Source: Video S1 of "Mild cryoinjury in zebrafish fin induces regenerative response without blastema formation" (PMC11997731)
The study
The authors injure zebrafish fins in several ways, including a local cryoinjury made by touching the fin surface for 15 s with a fine steel needle cooled in liquid nitrogen. They ask which injuries switch on regeneration genes and regeneration-response enhancers, and what damage the cryoinjury does.

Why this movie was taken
It is part of the assessment of tissue damage after cryoinjury. The fish is Tg(gata1:mRFP), whose red blood cells carry a red fluorescent protein; the signal appears here in red to yellow. An anaesthetised fish lying on agarose was filmed live with a fluorescence microscope at 1 day post injury (1 dpi); the methods give 5 s of capture. Single panel; no clock or scale bar is visible in the frames supplied, and some frames of the file are repeats. In the opening frame, a dashed circle appears to mark the cryoinjured region (as circles do in the paper's figure), and white and yellow arrowheads mark two sites chosen by the authors; these overlays are absent from the last frame.

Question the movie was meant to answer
What is blood flow like in and around the cryoinjured area one day after injury?

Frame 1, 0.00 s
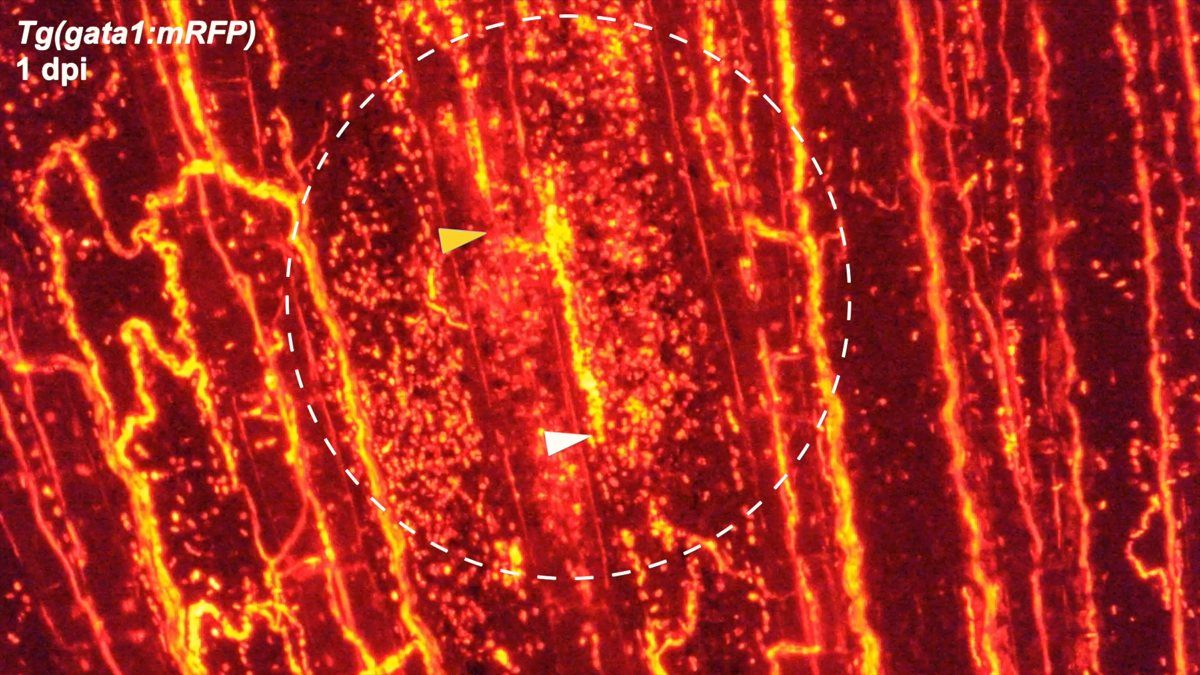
The system is the circulation of a zebrafish fin, read through its erythrocytes: gata1:mRFP labels red cells rather than vessel walls, so a vessel shows only where red cells fill it. In fins generally, each bony ray carries an artery outward from the body, veins beside the ray return the blood, and fine branches link them across the soft inter-ray tissue. The experiment asks which of these routes still carry blood a day after local freezing.

Away from the injury, red cells form long, mostly continuous columns along the rays, with only sparse single cells between them. Inside the circle that order is lost: hundreds of separate red cells lie scattered across the tissue, many with no vessel outline around them, which points to haemorrhage through freeze-damaged vessel walls. Near the centre, one filled segment stops near the yellow arrowhead, and a densely packed column ends abruptly at the white one, so these vessels are probably broken or blocked. The surrounding haze could be pooled cells out of focus or mRFP released by lysed cells. Filled vessels still run along both flanks of the injury, so the damage is local. A single frame cannot show flow; movement must separate perfused vessels from stagnant blood.

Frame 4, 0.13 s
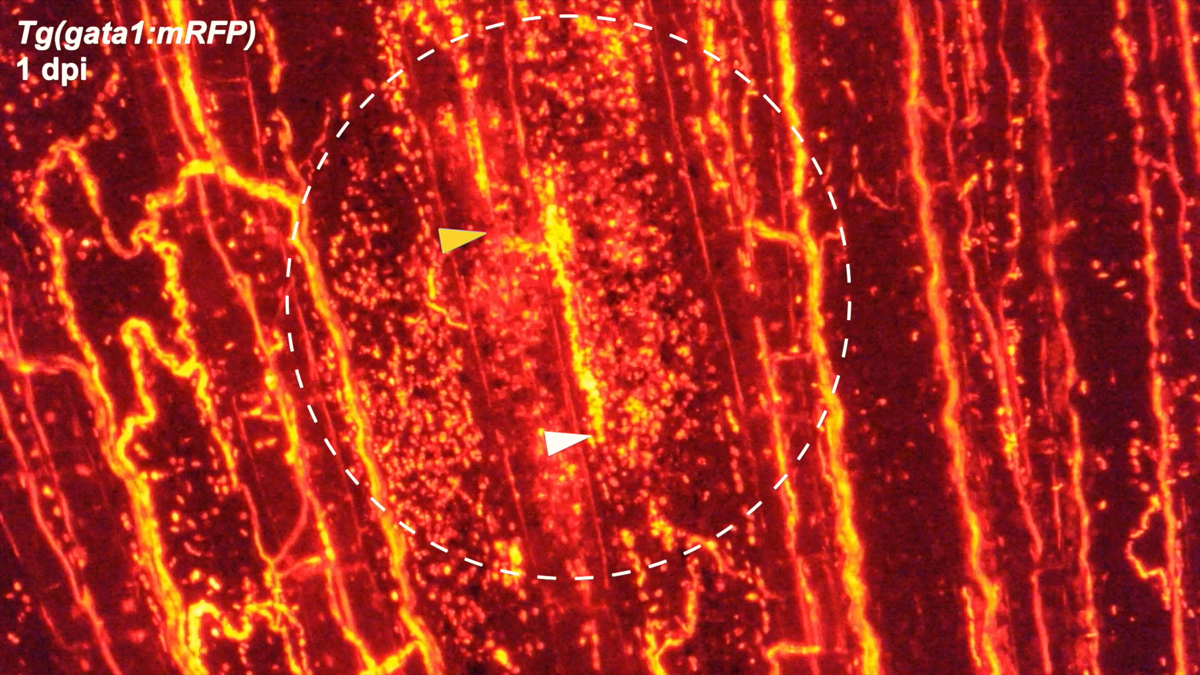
Blood is moving through the fin outside the injury, while nearly all red cells at its centre stay put: the first separation between perfused and stagnant blood. On the uninjured side farthest from the wound, a fine cross-branch that was nearly invisible now shows as a continuous line joining two vessels, so red cells have just entered a vessel already there; growth is impossible in a tenth of a second. The whole pattern changes once, in the latest frame, after near-identical ones that are probably repeats.

The scattered cells, the segment at the yellow arrowhead and the packed column at the white one keep their arrangement, as expected of extravasated cells and a blocked vessel. The filled columns on both flanks do not: their texture shifts by about half a cell length, so they carry flow. One thin, faint vessel along the central ray, running between the yellow arrowhead and the packed column, also changes. Its few cells shift by a fraction of a cell length in the inner part and by about one nearer the margin, so the core may not be wholly without flow. A single step cannot fix direction safely.

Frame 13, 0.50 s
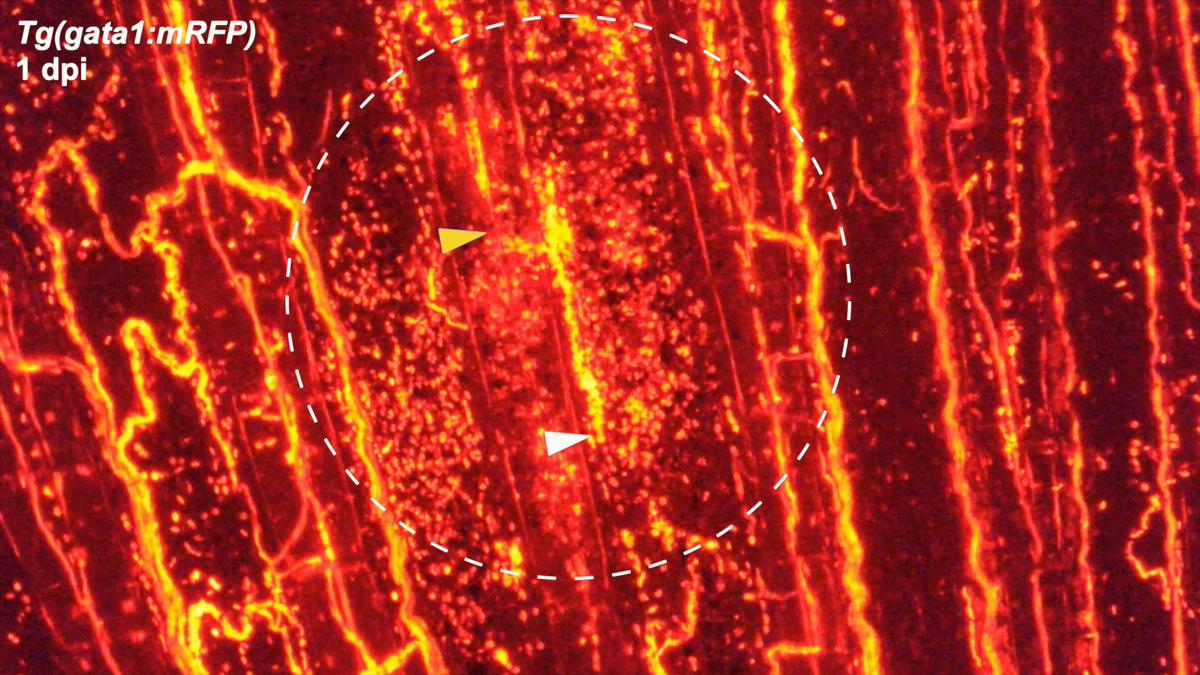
Red cells keep moving through the fine vessels around the injury, and some of that flow reaches inside its margin. Just within the circle, beside the flank vessel on the less tortuous side, red cells that had been separate beads with gaps now form a more continuous line. Just outside, a small curved vessel also fills from fragments into a continuous thread, and among the uninjured rays red cells redistribute between neighbouring fine branches. Such intermittent filling is expected where few red cells enter each capillary at a time.

Most of the centre does not follow: the scattered cells, the segment at the yellow arrowhead and the packed column ending at the white one keep their arrangement, which fits extravasated cells and stagnant, perhaps clotted, blood. The exception is the thin vessel along the central ray, whose few cells shift again by a fraction of a cell length in the same direction as before, toward the end where the rays spread apart. The large flank columns stay filled, but their texture shifts the other way, toward the end where the rays converge, probably the fin base. That is as expected of an artery running outward and veins returning blood.

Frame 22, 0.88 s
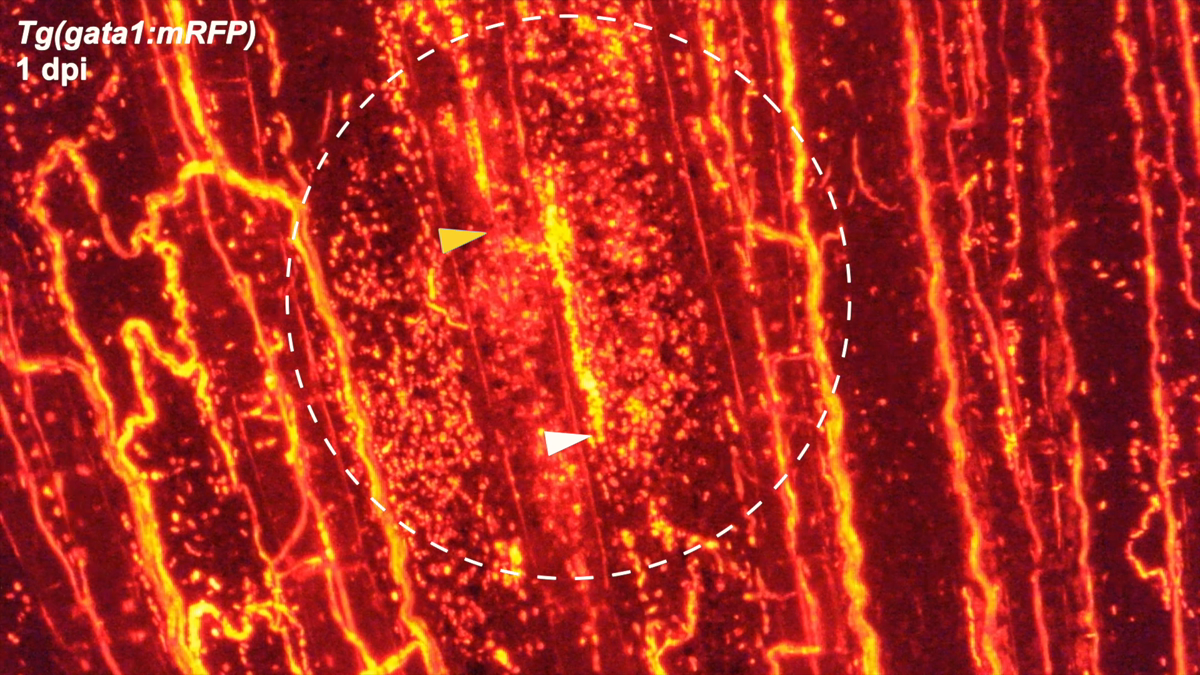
No new redistribution of red cells can be resolved over this interval. The beaded red cells in the fine vessels of the uninjured rays change no more than neighbouring frames differ from each other, and the columns flanking the wound stay filled without the shift in texture they showed at earlier steps. Flow has probably not paused; the frames are probably repeats that hide movement.

The scattered cells in the injury, the segment at the yellow arrowhead and the packed column ending at the white one also hold their arrangement. Because vessels outside look equally still, this adds no support for stagnation at the centre. That case rests on the earlier steps, when the flank columns shifted and the equally dense column at the white arrowhead did not.

A few isolated red cells in uninjured inter-ray tissue hold their places too, perhaps lodged in capillaries. A lone stationary cell is therefore not proof of haemorrhage; the dense scatter inside the wound is the stronger sign.

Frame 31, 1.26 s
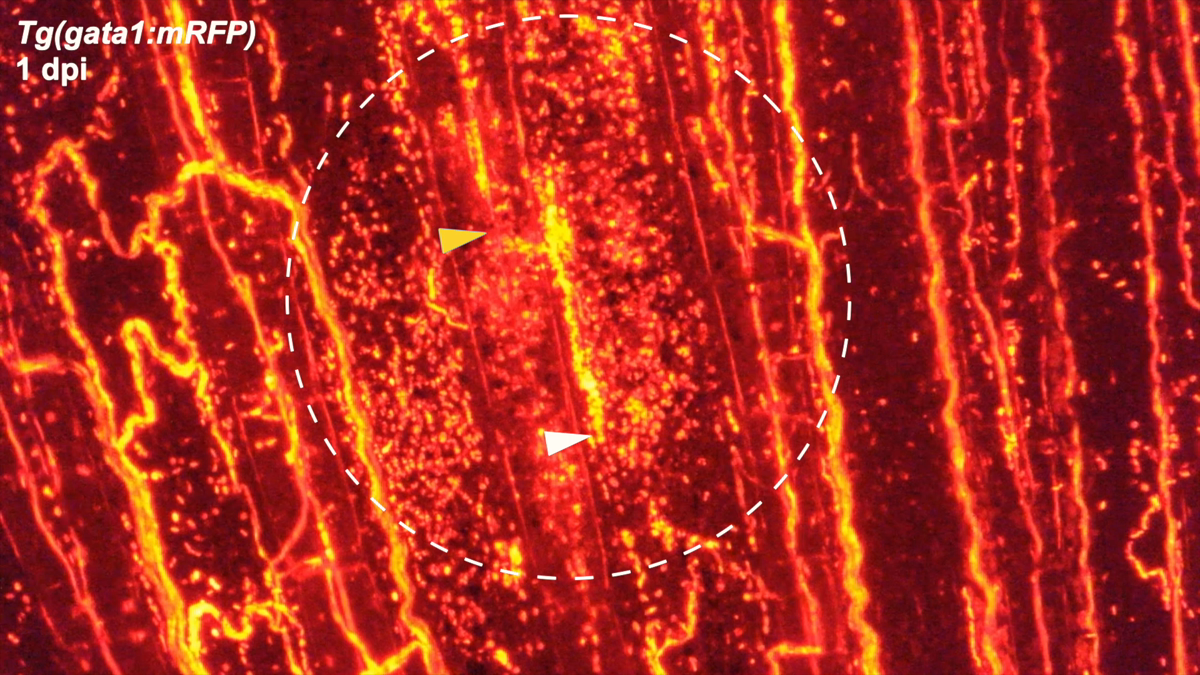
Red cells are again on the move in the fine vessels bordering the injury. Just outside the circle, on the less tortuous side, the small curved vessel that earlier filled into a continuous thread now breaks back into separate cells with gaps, its leading cells having moved up the limb that runs along the ray. A vessel that fills and then empties within about a second is carrying a passing train of red cells with plasma behind it. Only red cells are labelled, so the vessel itself has not necessarily narrowed.

In the tortuous vessels on the other flank, the packed columns stay filled while their texture advances by a fraction of a cell length, as it did at earlier steps, so they flow, slowly.

The scattered cells, the segment at the yellow arrowhead and the packed column at the white one keep their arrangement. A column as dense as the flank vessels but without any shift is best read as stagnant blood. The thin vessel along the central ray again moves its few cells outward, so the stagnation spares one route through the core.

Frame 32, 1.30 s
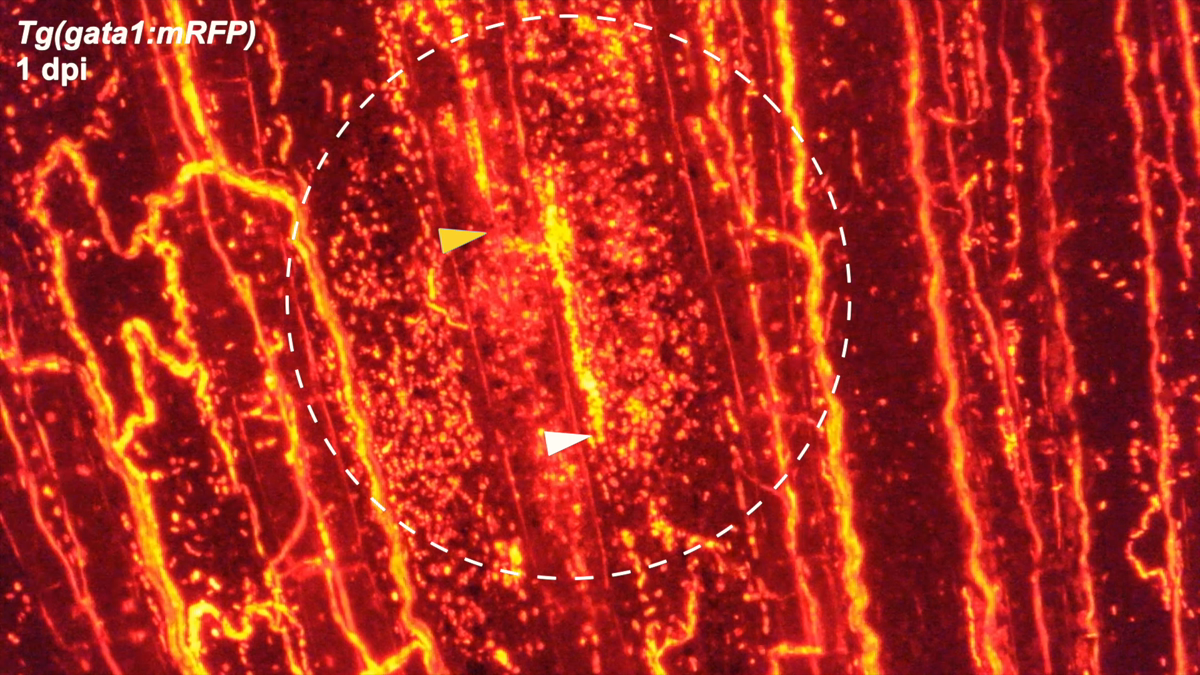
Red cells are redistributing among the fine branches beside the injury, so this neighbouring network is still perfused. In the nearest uninjured ray, a cross-branch seen only as a fragment beside the thinner vessel now forms a thread reaching the large one, so cells probably move from the thinner vessel toward the larger, and a curved branch nearby fills further along its length. Meanwhile, the small curved vessel just outside the circle loses most of the red cells in its lower bend, continuing the emptying seen earlier. Opposite changes in neighbouring branches suggest that red cells pass in trains, rather than that the whole network constricts.

Just inside the circle, a short red-cell streak appears beside the large flank vessel, so flow reaches the injury's edge.

The centre keeps its arrangement at both arrowheads and among the scattered cells, while the few cells in the thin vessel along the central ray advance outward again, by about half a cell length in its inner part. A small cluster in uninjured inter-ray tissue also stays put, so stationary cells are not unique to the wound.

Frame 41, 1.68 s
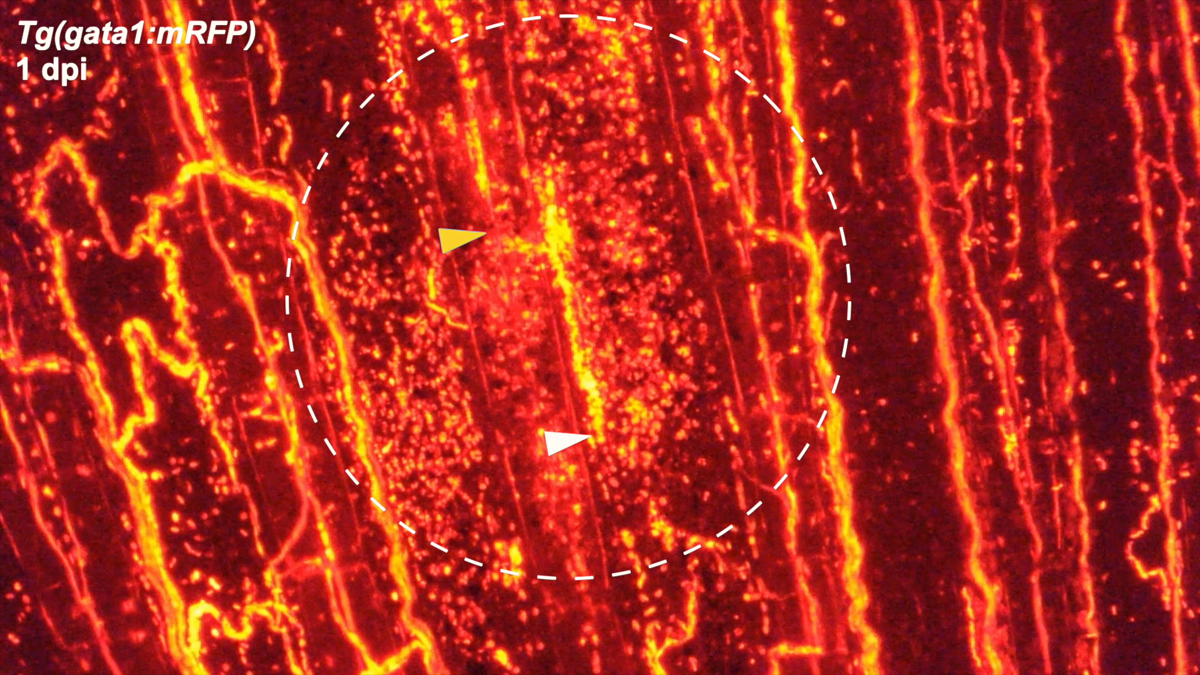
Red cells show no resolvable redistribution over this interval, either in the fine branches beside the injury or at its centre. The cross-branch and curved vessel that had just changed now hold their pattern, which is unlikely to mean that flow stopped everywhere at once. Repeated frames probably hide the movement, so the centre's stillness adds nothing to the case for stagnation.

The held pattern does separate two kinds of line within the injury. A few thin, smooth, very straight lines run lengthwise through the tissue, and they have stayed the same at every earlier step, so they show no sign of flow; they could be fluorescence along the edges of the ray bone. The route whose cells have moved is a different one, a fainter and broken line between two of them, largely lost in the haze along the central ray. Its position inside the ray and its outward flow suggest the ray's artery, though only a vessel marker could confirm that.

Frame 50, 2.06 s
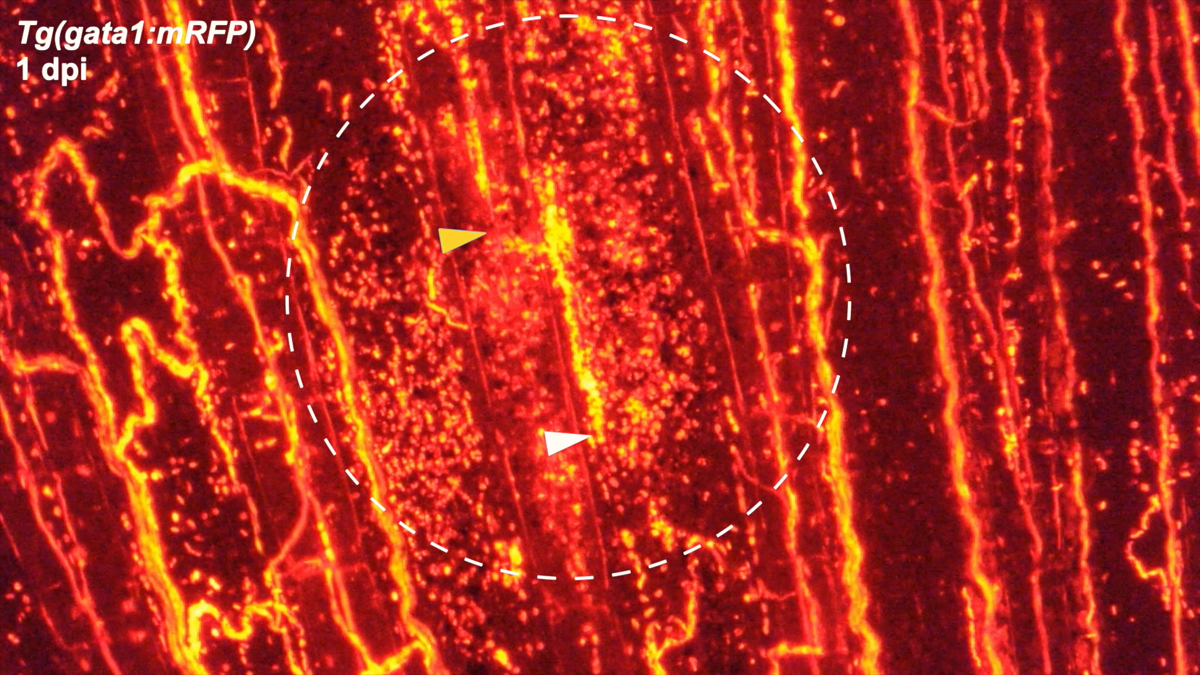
Red cells drain through a short connecting branch in the nearest uninjured ray, adding to the evidence that the network beside the wound is perfused. The branch had been nearly empty at its junction with the large vessel; its brightest cells now lie about a cell length closer to that junction, and a line of cells joins the large vessel to the curved segment serving the thinner neighbours. Over the recent steps these cells have moved steadily from the thinner vessels toward the large one, so the branch probably returns blood to a vein. An arrested or clotted branch would not behave this way. The pattern changes in one step early in the interval and then holds.

Most of the centre again fails to follow. The scattered red cells, the segment at the yellow arrowhead and the packed column at the white one keep their arrangement across a step in which nearby vessels changed. The thin vessel along the central ray does follow: its cells creep outward by a fraction of a cell length. Blocked flow at the core is therefore extensive but not complete.

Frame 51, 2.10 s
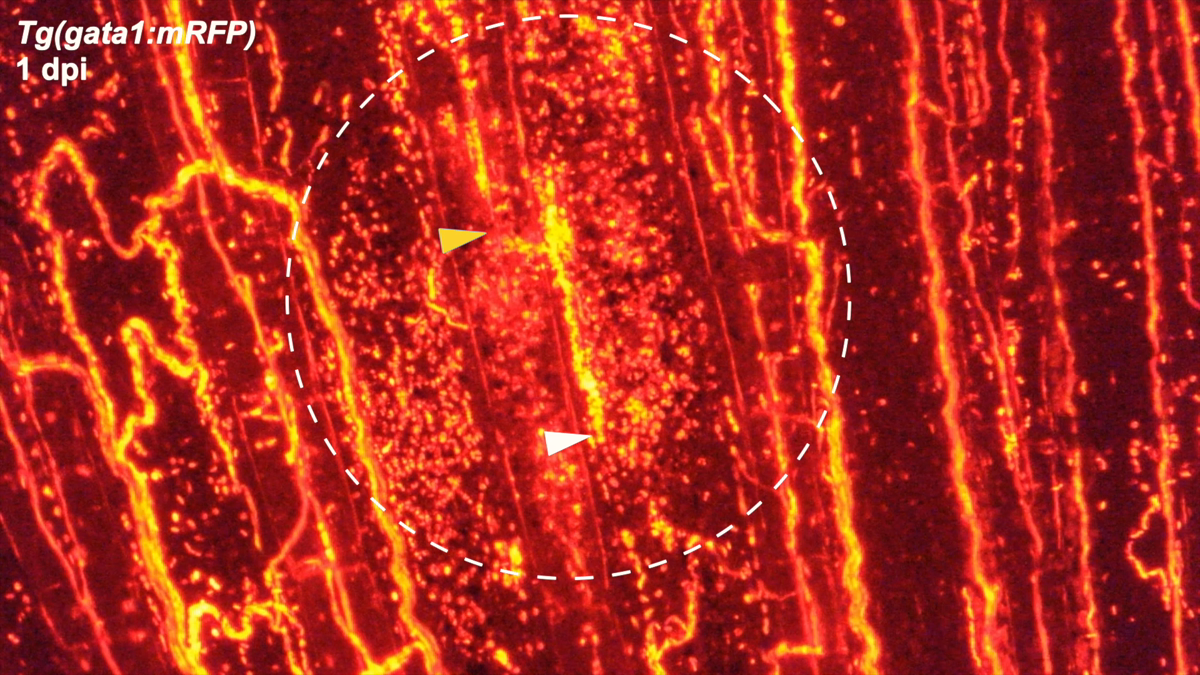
Red cells move on through several fine branches of the uninjured rays in a single step, so this network is still perfused. In the ray farthest from the wound, a side vessel that carried an unbroken column now holds a short train of red cells with a gap behind it, and its cross-branch loses its far end. The lower stretch of the same side vessel becomes more continuous. Followed over the steps so far, trains and gaps in this vessel travel outward, opposite to the large vessel beside it, as expected of an arterial branch beside a vein.

Bright single cells beside these changing vessels stay exactly in place, perhaps held in capillaries or stuck to the wall. Local arrest therefore occurs even in perfused tissue.

Just inside the circle, the link to the less tortuous flank vessel looks smoother as cells move along it into that vessel. The central scatter and both arrowhead sites remain unchanged, again favouring stagnation there, while the thin vessel along the central ray moves its cells outward once more.

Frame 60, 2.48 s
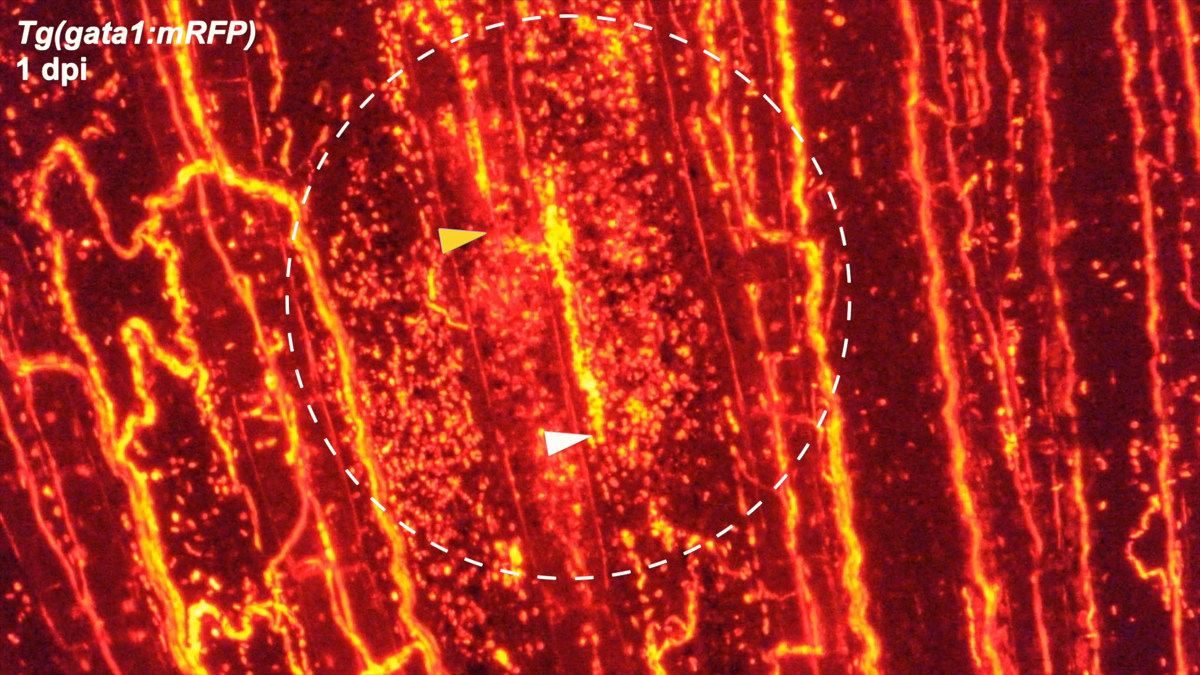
The red cells hold the same pattern throughout the fin over this interval, both in the fine branches just seen to redistribute and in the wound. Flow is unlikely to have stopped everywhere at once, so these are probably repeats of a single captured image, and the centre's stillness here is not fresh evidence of stagnation.

The earlier steps show how slow this circulation is. Red cells have shifted in abrupt steps roughly 0.4 s apart, with stillness between. If the file plays in real time, the columns on the flanks have moved by only about half a cell length per step, and cells in the inner part of the thin central vessel by about a quarter to a half. Shifts this small let the same cells be followed from one step to the next, so direction can be read: outward in the thin central vessel, inward in the large flank vessels. Only the large vessels of the uninjured rays seem to move faster, at about one cell length per step. The scattered cells and the packed column at the white arrowhead show no shift at all.

